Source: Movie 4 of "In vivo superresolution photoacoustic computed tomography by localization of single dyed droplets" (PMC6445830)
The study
The authors develop photoacoustic computed tomography (laser pulses in, ultrasound out) of blood vessels in living mice, using injected oil droplets loaded with the absorbing dye IR-780 as tracers. Droplets are about 4 to 30 µm across and are delivered through a carotid catheter toward the heart.

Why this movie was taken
Other recordings look at the cortical layer from above; this one images a coronal plane (Bregma -1.0 mm) to look deeper in the brain. The mouse is a 6- to 8-week-old female Swiss Webster, anaesthetised, with scalp cut and skull intact. It is a single greyscale panel; brighter means stronger photoacoustic signal at 780 nm, which can come from haemoglobin in blood or from dye droplets. The paper's coronal series was acquired after droplet injection at 20 frames per second; which part of it is shown is not stated. The printed clock runs from 0 to 19950 ms, 50 ms per frame. Scale bar 1 mm.

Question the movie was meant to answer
Does the signal in this coronal plane change over time after droplet injection, and if so where, at what depth and in what way?

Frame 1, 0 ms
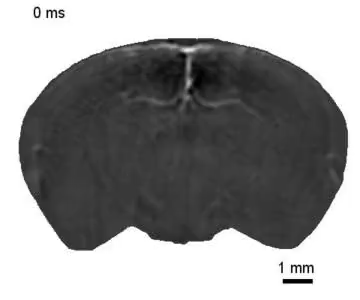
This plane cuts across both hemispheres of a living mouse brain, where arteries feed cortex and deep nuclei through capillaries only a few micrometres wide and veins return blood to the dural sinuses. Haemoglobin makes blood-filled vessels absorb at 780 nm, and IR-780 droplets should add stronger, discrete sources. Droplets sent toward the heart would enter the general arterial stream, reaching the brain through the vessels still open. Small ones might pass or squeeze through capillaries, while those tens of micrometres across would probably lodge upstream. The experiment asks whether such arrivals, transits or arrests can be detected below the cortex.

At time zero, large vessels dominate. The strongest signal sits at the dorsal midline, where the superior sagittal sinus collects cortical venous blood. It continues about 1.5 mm down the interhemispheric fissure, which carries midline arteries and veins. Near 2 mm depth, two thin wings spread laterally, probably vessels along the callosal–ventricular border, possibly with choroid plexus. Deeper tissue is nearly uniform, but weaker light and unresolved capillaries mean this does not show poor perfusion; the dark zones beside the fissure may likewise be reconstruction effects. One frame cannot separate blood from droplets already present, so it serves only as the reference.

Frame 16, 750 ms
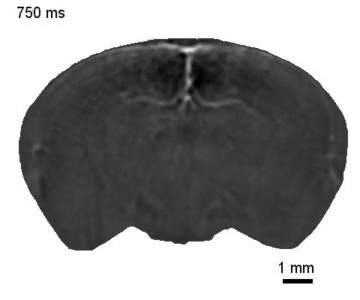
A droplet now travels through a vessel in the lateral cortex of one hemisphere, the first absorber in this plane whose path can be followed. It appears at 550 ms near the side margin, about 5 mm from the midline, and by 750 ms has moved 0.4 mm toward the ventral brain as one compact source. Its speed falls from about 4 mm/s to under 1 mm/s. In other work, flow in small mouse brain vessels is below about 5 mm/s (PMC10275987), so this fits a droplet carried by blood. An arteriole dividing toward its capillaries would slow it like this, but so would a vessel turning out of the thin plane.

The sagittal sinus and wings mostly hold their haemoglobin signal. The fissure is less constant: a source 1.5 mm down, present from the start, is missing at 750 ms, while another at the junction with the wings switches on in brief steps from 450 ms. Droplets entering, pausing and leaving would do this. No heartbeat shows in the steady background, but display processing may have removed small pulsations.

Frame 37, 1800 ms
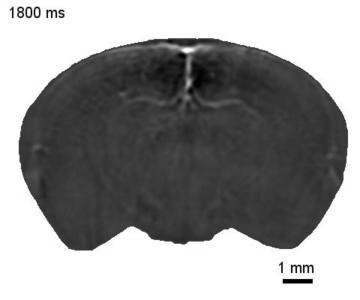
The lateral droplet slows almost to a stop, as expected if it is wedging in a narrowing vessel. It moves only another 0.3 mm ventrally after 800 ms, barely shifts from about 1400 ms, and is still there, weaker, at 1800 ms. A vessel turning out of the plane could also slow and dim it.

A second droplet enters the medial cortex of one hemisphere at 1700 ms, 0.8 mm from the midline and nearly 1.3 mm deep. It moves about 0.1 mm toward the pial surface by 1800 ms, near 1 mm/s. An ascending venule would carry it that way, though a recurving arteriole cannot be excluded.

From 1200 ms the superior sagittal sinus and its flanking vessels gain separate strong absorbers in abrupt steps of 50 to 100 ms, then return to the same resting level. Droplets draining through the sinus fit this better than breathing, which should change venous filling more smoothly. Brief sources also cross one wing at 1250–1300 ms, the fissure source 1.5 mm down keeps switching on and off, and a source at the outer end of the other wing stays fixed. Deeper nuclei show no arrival.

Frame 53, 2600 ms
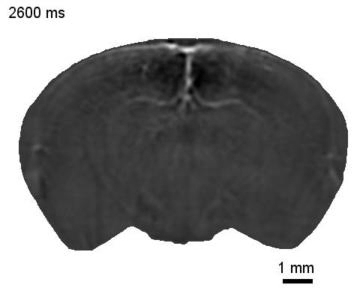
A droplet held at the outer end of one lateral wing now leaves it, as expected if arterial pressure pushes a temporarily lodged droplet onward. The source, 2.3 mm from the midline, has been there since the first frame with only brief gaps, stays until 2350 ms and is absent from 2400 ms, while the wing itself persists. The fissure source 1.5 mm down, also held since the start, is last seen at 2300 ms. Exit from the thin plane would look the same at both sites, and no onward path is visible.

The medial cortical droplet creeps slightly closer to the pia and stops being a compact source after 1900 ms, while the lateral droplet is last seen at 1850 ms. From 2550 ms new sources occupy the cortex 1.5 mm from the midline, 0.9 mm deep, and the superficial cortex of the other hemisphere, 2.8 mm out. Both stay fixed to 2600 ms, so they suit held droplets or vessels crossed by the plane.

The sinus and its flanks carry absorbers in about three quarters of these frames, suggesting continued droplet drainage. Deeper nuclei show no arrival.

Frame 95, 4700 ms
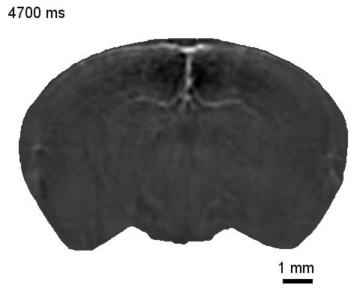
Several droplets appear held at fixed cortical sites, flickering without travelling, while others pass along and below one lateral wing. The source 1.5 mm from the midline stays until 3400 ms, flashes at 3550 and 3650 ms and is then gone. The opposite superficial source, 2.8 mm out, blinks on its own schedule to 3700 ms and returns at 4000 ms. Their unequal timing and unchanged positions speak against one breathing movement; either droplets sit near the detection limit, or successive droplets use the same channel.

At 3050–3200 ms a source reaches the outer part of one wing and then appears 0.25 mm farther out and deeper. Another settles just above that wing, about 1.6 mm from the midline, from 3250 to 3650 ms. At 4500–4550 ms a source shows 0.9 mm out and nearly 2.6 mm deep, beneath the wing, probably in the anterior hippocampus or ventricular roof. Strong sources follow in the medial wing at 4550 and 4700 ms, but no continuous path joins them.

The fissure is not constant: brief absorbers occupy its trunk at 2850–3000 and 3400–3500 ms. The sinus keeps receiving them too. Deeper nuclei show no arrival.

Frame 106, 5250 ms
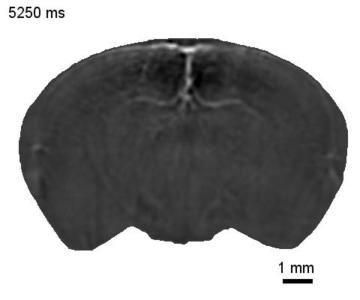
Two droplets probably occupy one penetrating vessel in the cortex, making its course visible. At 5250 ms separate sources lie 0.9 and 1.4 mm deep, about 1.5 and 1.7 mm from the midline, one below the other, so the streak perpendicular to the surface is not a single absorber. The lower site had already flashed at 4900 ms. A penetrating arteriole or ascending venule runs this way, but neither source travels, so flow direction cannot be read.

Beside the sagittal sinus a flanking vessel is nearly always bright from 4900 ms, suiting a held droplet or a stream of them. A pial source on that same side, 3.7 mm out, holds its place to 5050 ms and is back at 5200 ms. In the opposite medial cortex, a source appears 0.55 mm from the midline and 1.1 mm deep at 5200 ms.

The medial wing source lasts to 4750 ms. Absorbers appear at the wing–fissure junction at 4750 and slightly higher at 4800 ms, and again at 5250 ms. Droplets draining medially from wing to fissure could explain the sequence, but the jumps between frames are too large to prove it. Deeper nuclei show no arrival.

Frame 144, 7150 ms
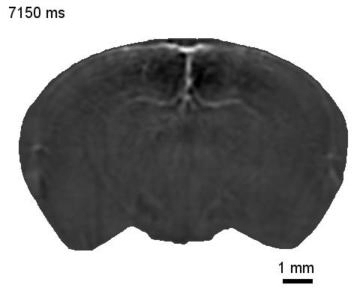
Droplets are held for hundreds of milliseconds in several cortical vessels while one moves through tissue below a wing. From 6600 to 6700 ms a source about 1.4 mm from the midline and 2.6 mm deep rises 0.25 mm toward the wing and slightly medially, about 2.5 mm/s; a source lies in the wing itself at 6750 ms. This suits a vein draining upward from hippocampus or ventricular lining, although an arterial branch could run the same way.

The presumed penetrating vessel keeps its upper source almost continuously to 6700 ms. New fixed sources last from 5650 to 6400 ms at 0.65 mm from the midline, and from 6450 ms in the opposite medial cortex, 1.1 mm deep. A pial source 3.6 mm out is seen at 5500–5600 and 5750–6000 ms, and one about 2 mm out blinks on from 6850 ms. Such stops fit droplets caught in narrow segments and later freed, but none is seen entering or leaving.

The medial wing site holds a source from 5500 to 5700 ms, and an absorber stays beside the lower fissure trunk from 5650 to 6200 ms. Sinus events remain frequent. Deeper nuclei show no arrival.

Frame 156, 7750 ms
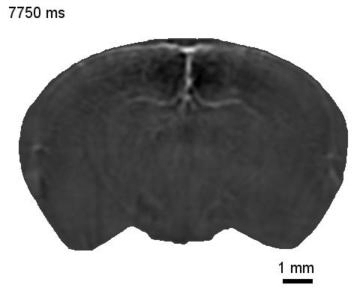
Two compact sources now occupy the deepest cortex on one side, where droplets probably pause in small vessels near the callosal border. One, about 0.65 mm from the midline, returns to a site used about a second earlier and holds from 7450 to 7650 ms. The other, 1.7 mm out and just above the lateral wing, had flashed at 6800–7300 ms and then stays on from 7550 to 7700 ms. Both are absent at 7750 ms while the wing and fissure trunk stay steady, so a laser change is unlikely. Neither travels, so release downstream cannot be told from exit through the plane or a fall below detection.

In the upper cortex, the pial site 2 mm out goes off after 7250 ms and returns at 7450–7500 ms. The site 3.6 mm out is bright again at 7300–7350 ms, which favours a reused channel or a droplet that stayed there undetected. The medial source of the opposite hemisphere disappears after 7300 ms. The presumed penetrating vessel keeps its source to 7600 ms and loses it within one frame, an abrupt loss that suits a departing droplet better than slow tissue drift. Deeper nuclei show no arrival.

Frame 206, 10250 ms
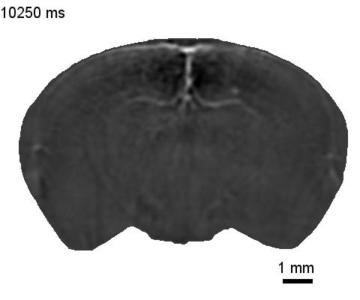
A droplet appears stuck in a small vessel of the deepest cortex for more than two seconds, then goes. The source just above one lateral wing, 1.7 mm from the midline, is back at 7800 ms after a single missing frame and stays put until 9900 ms, with another brief gap near 8700 ms, before disappearing abruptly. Its counterpart across the midline, 1.65 mm out and 1.7 mm deep, flashes at 9350–9400, 9950 and 10100 ms and is then steady from 10200 ms. One leaving as the other arrives argues against a laser change, and their near-mirror positions suggest paired vessels close to the callosal border.

Below the second site, a weaker source holds still from 9300 to 9750 ms about 2.7 mm deep, under the wing and probably in dorsal hippocampus or along the ventricle. It is the deepest medial arrival so far, so absorbers do reach vessels beneath the callosum.

The fissure also changes: brief sources appear in its trunk at 8000 and 8600 ms, with repeated ones in its upper part from 9050 to 9650 ms. The sinus is active in the same period, consistent with continuing venous passage. Deeper nuclei show no arrival.

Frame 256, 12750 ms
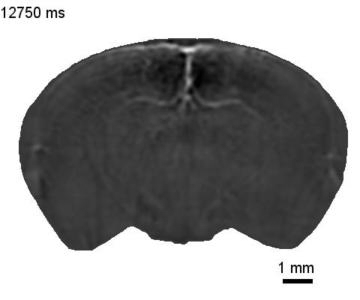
A droplet probably moves from the inner end of one wing into the interhemispheric fissure, following a vessel toward the midline and up. A faint source at the wing's inner end from 10300 ms becomes strong at 10450 ms, reaches the fissure by 10550 ms, roughly 0.3 mm in 250 ms, and is seen there again at 10650 ms. Sources 0.15 mm higher at 10950–11100 ms continue the line, though they may be different droplets. Flow converging on the midline suits a collecting vein; a branch of a midline artery would carry droplets outward.

Across the midline, the deep cortical source 1.65 mm out stays almost continuously to 11200 ms, then drops within one frame. It flashes again at 11450 and 12650 ms, so either the droplet stayed and became undetectable or another used the site. The outer end of the opposite wing, 2.3 mm out, receives sources at 11050, 11400 and 12400–12600 ms, repeating the place occupied at the start.

Arrivals fall sharply between about 11500 and 12350 ms, and the sinus is nearly quiet throughout. At 12650–12750 ms a source 1.4 mm out and 0.7 mm deep suits the upper part of the presumed penetrating vessel. Deeper nuclei show no arrival.

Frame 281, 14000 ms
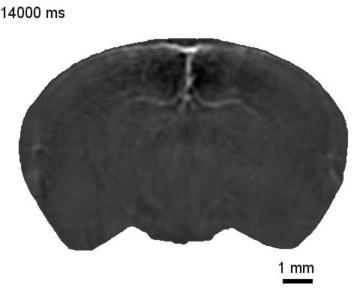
A droplet probably travels inward along a lateral wing and similar absorbers then pause at the wing's medial end. Sources 1.3, 0.9 and 0.8 mm from the midline appear in consecutive frames from 13050 to 13150 ms, all on the wing, implying several millimetres per second toward the midline if they are one droplet. The same medial stretch, about 0.9–1.0 mm out, then holds the strongest deep source so far at 13450–13550 ms, and again at 13700–13750 and 13950 ms. Movement toward the midline suits a collecting vein, as in the preceding interval.

The source in the presumed penetrating vessel lasts to 12850 ms. On the opposite side a compact source 1.65 mm out and 0.85 mm deep stays at 13500–13650 ms and returns at 13850–13900 ms, so it is held or reused there. A superficial source about 2.1 mm out flashes at 13800 ms. The other wing and the fissure junction each receive one brief source near 13650–13700 ms.

After a quiet period, the sinus gains two separate absorbers at 14000 ms, with another beside the fissure. Discrete arrivals explain this better than breathing, because the tissue around them does not shift. Deeper nuclei show no arrival.

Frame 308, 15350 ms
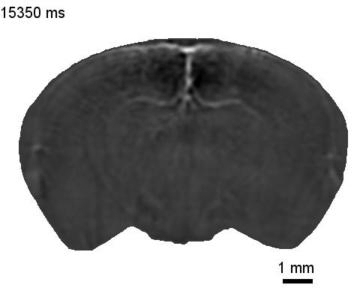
A pial or uppermost cortical vessel in one hemisphere now holds a strong absorber, as expected if a droplet is slowed or stuck there. A compact source about 2.3 mm from the midline, just under the surface, appears at 14700 ms and keeps the same place to 15350 ms, switching off for one or a few frames at a time. A neighbouring point joins it briefly. Its return to almost equal strength suggests one held droplet near the detection limit more than a string of droplets of different sizes, but display processing could also even out the strength.

The cortical site 1.65 mm out and 0.85 mm deep on that side is bright again at 15000–15050 ms, so this channel continues to be used. A new site close to the fissure, 0.25 mm from the midline and 0.6 mm deep, flashes at 15150 and 15250–15300 ms. In the opposite cortex a compact source 2 mm out and 1 mm deep appears in one frame, at 15100 ms, as a quick transit would.

The sinus returns to its resting level by 14100 ms and stays quiet. With it, the wings and fissure trunk show few arrivals, suggesting fewer droplets in the plane. Deeper nuclei show no arrival.

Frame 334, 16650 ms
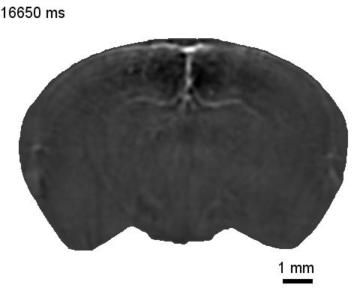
A droplet moves along the wing opposite the earlier medial wing events and then turns up toward cortex. Between 15900 and 16000 ms the source travels 0.2 mm toward the midline within the wing, then rises 0.14 mm by 16100 ms and fades. From 16550 to 16650 ms a compact source lies a little higher on the same line, 0.8 mm from the midline, so the same channel may be filled again. The average pace, near 2 mm/s, fits a small vessel. It could be a vein ascending from the wing, but an artery leaving it for cortex remains possible.

Other sites hold their absorbers. Above the outer part of this wing, a source 1.8 mm out stays at 15700–16150 ms with later flashes; it lies about 0.2 mm lateral to the site held earlier, so it may be a neighbouring segment. The cortical site 1.65 mm out is bright at 15500–16050 and 16400–16500 ms. Across the midline, the source 2 mm out and 1 mm deep reappears at 15650–15900 ms and several times to 16650 ms. A source 0.3 mm from the midline stays beside the fissure for most of the interval.

The sinus becomes active again, suggesting renewed droplet drainage. Deeper nuclei show no arrival.

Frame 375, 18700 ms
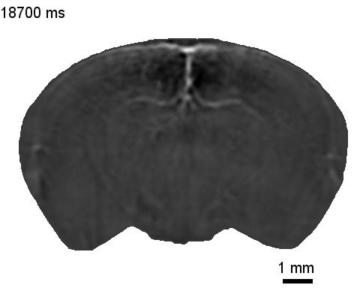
Small deep cortical vessels again receive and briefly hold droplets at sites used before. Above one wing, the source 1.8 mm from the midline is on at 16900–17050 and 17250–17500 ms, then gone. Across the midline, the site just above the outer wing receives absorbers at 17150–17300, 17950 and 18300–18400 ms, with small differences in position that suggest neighbouring branches more than one point.

At 17400–17500 ms a source holds near the inner end of that wing, 0.55 mm from the midline. At 17700–17750 ms one 0.6 mm out and about 1.6 mm deep shifts 0.1 mm toward the surface in one frame step, about 2 mm/s, which suits passage through an ascending vessel. From 18350 ms a new source, 1.05 mm out and 1.5 mm deep, stays almost continuously to 18700 ms, so it is held, not noise.

Beside the upper fissure, the source 0.4 mm from the midline persists with gaps to 18550 ms, far longer than ordinary flow would take to cross it. Brief absorbers also enter the upper trunk at 17050–17100 and 17350 ms. The earlier sources 2 mm and 0.8 mm out are last seen at 16850 ms. Deeper nuclei show no arrival.

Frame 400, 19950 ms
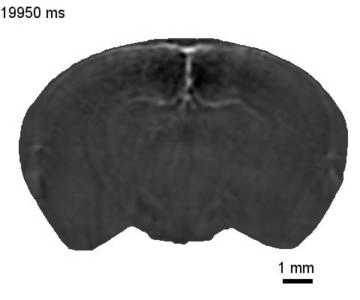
The medial part of one lateral wing again collects strong absorbers, as expected if droplets repeatedly pass through or pause in one channel. Sources appear about 0.9–1.0 mm from the midline at 19550, 19650–19700, 19850 and 19950 ms, staying within about 0.1 mm. At 19850 ms a second source sits beside it, 0.55 mm out, so more than one droplet occupies the wing. Sources at the wing–fissure junction at 19400 and 19500 ms come first, so no single path joins them.

The cortical source 1.05 mm out, held since 18350 ms, lasts with short gaps to 19600 ms, about 1.25 s, and then leaves; temporary arrest fits. Beside the fissure, a source 0.35 mm out and 1 mm deep stays from 19600 to 19750 ms, and the opposite source 0.4 mm out blinks to 19700 ms. The sinus gains absorbers abruptly at 19250 ms, with a flanking vessel at 19300 ms, and often from 19450 ms, suiting drainage more than breathing.

Across the recording, arrivals reach from the pial surface to vessels just beneath the wings, about 2.7 mm deep. Nuclei below that show none, but weaker light there means that droplets could pass undetected.

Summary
Arteries feed the cortex and deep nuclei through narrow vessels, and cortical surface veins drain into the superior sagittal sinus. Haemoglobin keeps the sinus, fissure vessels and two wings along the callosal–ventricular border visible throughout, while discrete absorbers, most likely droplets, come and go in and around them. One moves 0.8 mm down the lateral cortex from 550 ms, slows from about 4 mm/s almost to a stop, and is last seen at 1850 ms. Others move toward the midline along the wings, near 13050 and 15900 ms, or from wing into fissure near 10450 ms. Many stay fixed: at the outer end of one wing to 2350 ms, above one wing from 7550 to 9900 ms, at the near-mirror site from 9350 to 11200 ms with gaps, and in medial cortex from 18350 to 19600 ms. The sinus receives irregular bursts of brief absorbers, with a quiet period between about 10 and 13.9 s. The surrounding tissue does not visibly shift and its overall brightness is steady, so movement, breathing and laser changes explain little of this.

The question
Yes. Signal changes as compact sources that appear, move, pause and vanish, from the pial surface to about 2.7 mm deep, just beneath the wings, and in the fissure and sinus. Most stay or flicker at fixed sites for 50 ms to about 2 s; a few travel at roughly 1–6 mm/s, mostly as short tracks of three to six frames. One lateral vessel carries a droplet for 1.3 s. Nuclei deeper than about 2.7 mm show no arrival, though weaker light limits detection. Without a pre-injection baseline or a second wavelength, the movie does not prove that each source is dye, and abrupt, nearly equal on-and-off steps may partly reflect display processing. Source strength should not be read as droplet size.

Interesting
First, the lateral droplet slows and stops over about a second. A narrowing arteriole is a good explanation, because a collecting vein should not slow it; a vessel turning out of the plane is the rival. Confidence is moderate. Imaging adjacent planes at a higher frame rate would separate them.

Second, the medial part of one wing is reused near 4550–4750, 5500–5700, 13100–13950, 15700, 16850 and 19550–19950 ms; the event near 16000 ms belongs to the opposite wing. Motion toward the midline in both wings suggests collecting veins. In the companion recording from above, accumulated droplet positions outline the sagittal sinus, so some droplets evidently reach veins. Confidence is moderate for the route, low for vessel type. Oxygenation imaging could distinguish vein from artery.

Third, sources held for one to about two seconds suggest temporary plugging. In other work, most capillary stalls in mouse cortex last under 8 s (PMC10495839); fewer than 1% of 5 µm droplets arrest, while bodies near 30 µm are likely to be trapped (PMC10275987). Droplet size probably decides the outcome here too. Confidence is low to moderate, since repeated use of one channel could look alike. Sized droplets, uninjected controls and two-photon imaging of superficial cortex would test it.

